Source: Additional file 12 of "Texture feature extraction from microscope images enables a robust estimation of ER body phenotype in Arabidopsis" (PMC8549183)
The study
The authors develop image analysis of confocal micrographs to measure the shape, texture and displacement of ER bodies, compartments derived from the endoplasmic reticulum, in cotyledon epidermal cells of Arabidopsis thaliana seedlings. They compare wild type with several mutants in ER body-related genes.

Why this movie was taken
It is the time-lapse for the meb1-1 single mutant, which lacks a normal MEB1, a membrane protein of ER bodies; matching movies show wild type and other mutants. Seedlings express ER-targeted GFP, and cell walls are stained with propidium iodide. Each frame is a z-stack merged by maximum contrast projection. Red: cell walls. Green: ER bodies at the current time point. Blue: ER bodies at time 0, kept in every frame as a reference, so green and blue together look cyan. Single panel, 10 frames. No clock or scale bar is printed; the related figure describes a time-lapse over 10 s, but the interval for this file is not stated.

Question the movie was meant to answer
Do ER bodies in meb1-1 cells change position relative to time 0, and if so how much and where?

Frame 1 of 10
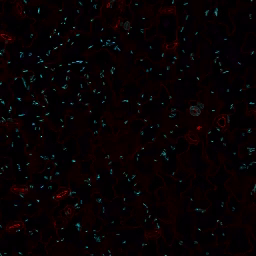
These cotyledon epidermal cells carry a standing chemical defence in ER bodies, rod-shaped swellings continuous with the ER that, in other work, are packed with β-glucosidases such as PYK10. Tissue damage is thought to bring these enzymes into contact with glucosides stored in the vacuole, releasing toxic products (PMC6959254). NAI2 is needed to build ER bodies; MEB1 and its relative MEB2 sit in their membrane, transport iron and manganese in other work and help keep the bodies rod-shaped (PMC11922923), and associate with NAI2. In living cells ER bodies normally travel with the ER and cytoplasm, driven by myosins on actin. The movie asks whether they still move without normal MEB1.

The mutant clearly still forms ER bodies: ER-targeted GFP is concentrated in many short, separate rods throughout the lobed pavement cells, whose walls stain faintly. Some rods lie end to end in files, probably along cytoplasmic strands or the thin cytoplasm pressed against the wall by the vacuole; others cluster. Most guard cell pairs stand out by stronger propidium iodide staining. Two small rounded pairs of cells, each split by a midline, also show signal in the GFP channel; they look like guard cell pairs, perhaps young ones, outlined by ordinary ER, although autofluorescence is not excluded because they are about as strong in the wall-stain channel.

Current and reference positions coincide almost everywhere, as expected at time 0, so this frame sets the baseline and says nothing yet about motility.

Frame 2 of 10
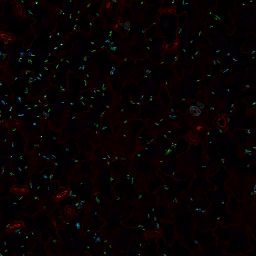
ER bodies in this mutant are moving, so normal MEB1 is not strictly required for their motility. Within one interval many rods occupy places that were empty at time 0, only about 30% of the time-0 rod positions are still filled, and the end-to-end file in the upper-left pavement cells has broken up or moved on. Walls and guard cells stay in register, which rules out seedling drift as the main cause. The likely drive is myosin XI pulling ER and cytoplasm along actin, with ER bodies carried along; the movie labels neither.

Movement is uneven. Some rods still match their reference, including a small group in the same region and several near stomata, while neighbours have shifted. They may lie in quieter cortical cytoplasm or be held by ER anchored to the plasma membrane. The rounded guard cell pairs that show GFP-channel signal also remain fixed, as whole cells should.

Rods look too alike to track individually across this gap, and the reference looks incomplete where rods have left, so neither speed nor direction is certain.

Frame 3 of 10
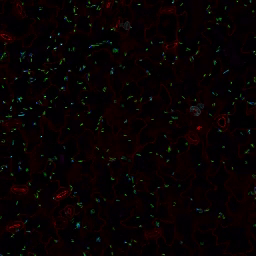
ER bodies in the mutant keep redistributing, and some now travel or gather along shared tracks. In an upper-left pavement cell, where the previous frame showed only scattered rods and a cluster at one end, GFP now forms a thin, nearly straight line several rod lengths long. A second, steeper file has formed farther down. Such alignment fits movement along cytoplasmic strands supported by actin bundles, though the line could also be a stretched ER strand, or one fast body caught at successive positions while the z-stack was collected.

Elsewhere rods have mostly changed place without one common direction, as expected if each cell streams along its own actin network. A minority stay put: one long rod at the left and a few compact bodies still overlap their time-0 positions. Their persistence across two intervals strengthens the case for a quiet or tethered subset, but does not separate those two explanations. The rounded guard cell pairs are fixed too, but they mark whole cells and say little about ER body tethering.

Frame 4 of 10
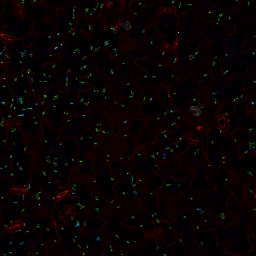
The aligned rods were short-lived: ER bodies in the mutant are streaming through these routes, not settling on them. The thin line in the upper-left pavement cell is gone within one interval, leaving a compact group near one former end, and the steeper file lower down has become a looser cluster. This argues against a long-lived ER strand and fits either a brief run of bodies along actin or one fast body caught repeatedly during the z-stack.

Other bodies hardly move. The long rod at the left and several in the central cells keep their time-0 positions, so fast and nearly still bodies coexist in the same region. A few small bodies in the central cells hold the same place as in the previous frame with little matching reference, suggesting they arrived after time 0 and then paused. If so, some stillness is temporary, as in stop-and-go myosin-driven transport, rather than permanent tethering. Overlap with the reference alone cannot exclude one rod replacing another.

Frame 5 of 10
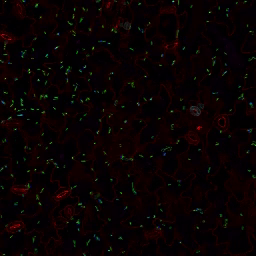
ER body traffic in the mutant continues without settling into a new arrangement: new short alignments form as older groups break up. In an upper pavement cell, a compact group gives way to a short, straight row, and a new curved file appears in a lower central cell. The brief line seen earlier was therefore not unique. Bodies probably gather repeatedly for a moment on actin-supported routes, although replacement by other bodies would look the same.

Mobile and quiet bodies still lie close together. The long rod at the left keeps its time-0 position while a dotted row beside it rearranges, and a small pair plus a neighbouring cluster in an upper-central cell hold their places from the previous frame while bodies around them change. This favours local control, by pausing or tethering, over a whole cell speeding up or stopping. One stomatal outline looks more complete, so slightly different depth sampling may explain some appearances.

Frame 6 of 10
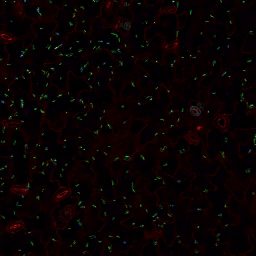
ER bodies that had seemed fixed can leave, so stillness in this mutant is at least partly reversible. The long rod at the left, which had overlapped its time-0 position through frame 5, is gone along with the dotted row beside it, while an upright group just above them stays. This weakens the idea of permanent tethering for that rod and fits a long pause that ended, perhaps when myosin re-engaged the ER around it. A shift out of the sampled depth is also possible.

Traffic elsewhere is still local. Near the upper stomatal outline, ER bodies now form a short curved file, with several slanted rods in the cells to its left, while a compact cluster below has dispersed. The curved file in the lower central cell persists from the previous frame, so not every alignment is gone within one interval; its bodies may have paused, or others may have replaced them along the same route.

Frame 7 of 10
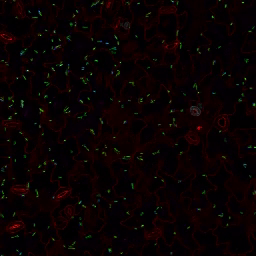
ER bodies in the mutant are still being carried locally, and this interval clears one stretch of cytoplasm while nearby bodies barely move. In an upper-left pavement cell, most of the slanted rods seen in the previous frame have left the middle of the cell, while the small group below the upper stomatal outline, and a rod beside its time-0 position, remain. Bulk streaming through part of the cell, probably pulled by myosin, would empty one region this way without disturbing its neighbour.

The curved file near that stomatal outline has become two steeper rods end to end, and the lower central file is reduced to one short rod, so its persistence was only a longer pause or brief replacement. Farther down the left side, several rods now lie side by side in a fan. Parallel packing suggests bodies gathering where flow slows, although chance convergence is possible. The upright group at the left and a cluster in a central cell hold their places.

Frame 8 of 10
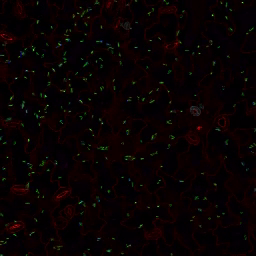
ER body traffic in the mutant refills space as readily as it clears it: slanted rods and small groups now occupy parts of the upper-left cells that were sparse one interval ago. The clearing was therefore temporary, as expected if bodies circulate with streaming cytoplasm, although bodies entering from another depth would look similar. The side-by-side fan has dispersed into scattered rods, so that packing was a brief encounter rather than a stable assembly.

Below the upper stomatal outline, the end-to-end rods now form a longer, spaced file, and another slanted row appears in a central cell. Both suggest travel along shared actin-supported routes, but individual bodies cannot be matched well enough to give a direction. In a lower-central cell, loose bodies have been replaced by a compact cluster, while a neighbouring cluster hardly moves. The upright group at the left moves by less than half a rod length in this interval, but it no longer overlaps any time-0 body: small steps since the start have carried it more than a rod length from the body it may come from. Slow creep therefore exists beside rapid rearrangement, which argues against a rigid tether for this group.

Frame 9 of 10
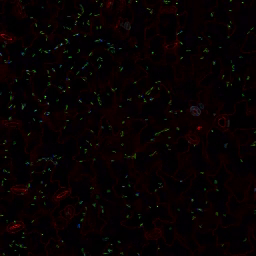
ER bodies in the mutant line up along one slanted route in the upper-left pavement cells, where a broken file now extends from rods lying at or beside time-0 positions. The middle of this route has held a rod in every frame so far, so it was never vacated; its lower end, occupied at time 0 but empty one interval ago, has refilled. A lasting actin-supported strand or cortical channel, with some bodies paused on it and others arriving, would explain this. A curved row lower on the left also abuts its reference. Overlap does not show that the original bodies came back, since one similar rod can replace another.

Older groupings have meanwhile broken up: the spaced file below the upper stomatal outline has largely gone, as has the compact lower-central cluster. In a neighbouring central cell, a short cluster has given way to a longer slanted row, probably bodies drawn out along a strand. A slanted rod and a small arc of bodies in the upper-left cells stay nearly fixed, while the upright group at the left creeps on by about half a rod length, so local pausing and slow drift continue beside active transport.

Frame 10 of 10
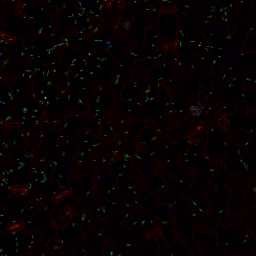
ER bodies in the mutant are still streaming at the end of the movie, and one upper-left route is now fully traced: the broken, slanted file of the previous frame is a nearly continuous line of GFP on the same path. This strengthens the case for a lasting route, probably an actin-supported strand, although one fast body caught repeatedly during the z-stack could also draw such a line.

Other groupings dissolve. The curved row lower on the left and the slanted row in the central cell have largely gone, while bodies now crowd together in an upper-right cell. The slanted rod that had seemed nearly fixed in the upper-left cells has left its place, another pause that probably ended. The upright group at the left, now compact, has slid on by almost a rod length, its largest step; if it is the same group throughout, slow creep has taken it about three rod lengths from its time-0 position.

Only about 5–8% of the time-0 rod positions are still filled. Without normal MEB1, ER bodies therefore combine rapid local transport with slow creep and pauses of varying length.

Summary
ER bodies are rod-shaped ER compartments that, in other work, store β-glucosidases for defence against herbivores. In these meb1-1 cotyledons they form throughout the lobed pavement cells without normal MEB1. Frame 1 is the time-0 baseline. By frame 2 many rods had left their reference positions while cell walls stayed in register, so the movement is inside the cells. Through frame 10 rods formed files and clusters that usually broke up within one or two intervals: a line in the upper-left cells in frame 3, a clearing in frame 7, refilling in frame 8, and a slanted file in frame 9 that became nearly continuous in frame 10. Nearby bodies often stayed still or crept slowly. One long rod held until frame 5 and was gone in frame 6; an upright group at the left slid by small steps, about three rod lengths in all if it is one group. The likely engine is myosin XI moving ER and cytoplasm along actin, with pauses or temporary tethering, but neither protein is labelled. The frame interval is not given; if the related figure applies, all this took about 10 s.

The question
ER bodies in meb1-1 do change position relative to time 0. About 30% of time-0 rod positions were still filled in frame 2, about 16% in frame 4 and 5–8% in frame 10, against 1–2% expected by chance, so almost all rods had left by the end. Displacement occurs in pavement cells across the field, is easiest to see in the crowded upper-left cells, and has no common direction. A minority held for several intervals, such as the long rod at the left and a rod in a central cell that kept its place through frame 6. Similar-looking rods and the missing scale and interval prevent measurement of speed. The wild-type movie, measured the same way, keeps about 27% after one interval and about 5% in its tenth frame, so there is no obvious loss of motility in this mutant; this compares one field of each, with intervals assumed equal.

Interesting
1. Rods filled the same slanted path in frames 9 and 10, partly over time-0 positions, and its middle held a rod in every frame. This could mean that a transport route outlasts its cargo, with some bodies paused on it. Moderate confidence: a fast body caught repeatedly during the z-stack could draw a similar line. Faster single-plane imaging with an actin marker, then latrunculin to depolymerise actin, would test it.

2. Still, creeping and fast bodies lie side by side: the long rod at the left disappeared after frame 5, and the upright group beside it slid off its time-0 position by frame 5. Stillness may be a reversible pause or slow drift of cortical ER, perhaps near ER–plasma membrane contact sites. Confidence is high for the coexistence and low for the cause, since rods can leave the sampled depth. Tracking photoconverted bodies alongside a contact-site marker such as VAP27 would test it.

3. Two small rounded pairs of cells with a midline, probably guard cell pairs, show fixed outlines in the GFP channel while pavement-cell rods rearranged around them, and no clear rods inside. Guard cells may have ordinary ER and few ER bodies. Confidence is high that they are fixed, moderate that they are guard cells, and low that the signal is all ER, because it is about equally strong in the wall-stain channel. Higher-resolution imaging with an unlabelled control and stomatal-lineage markers would test it.

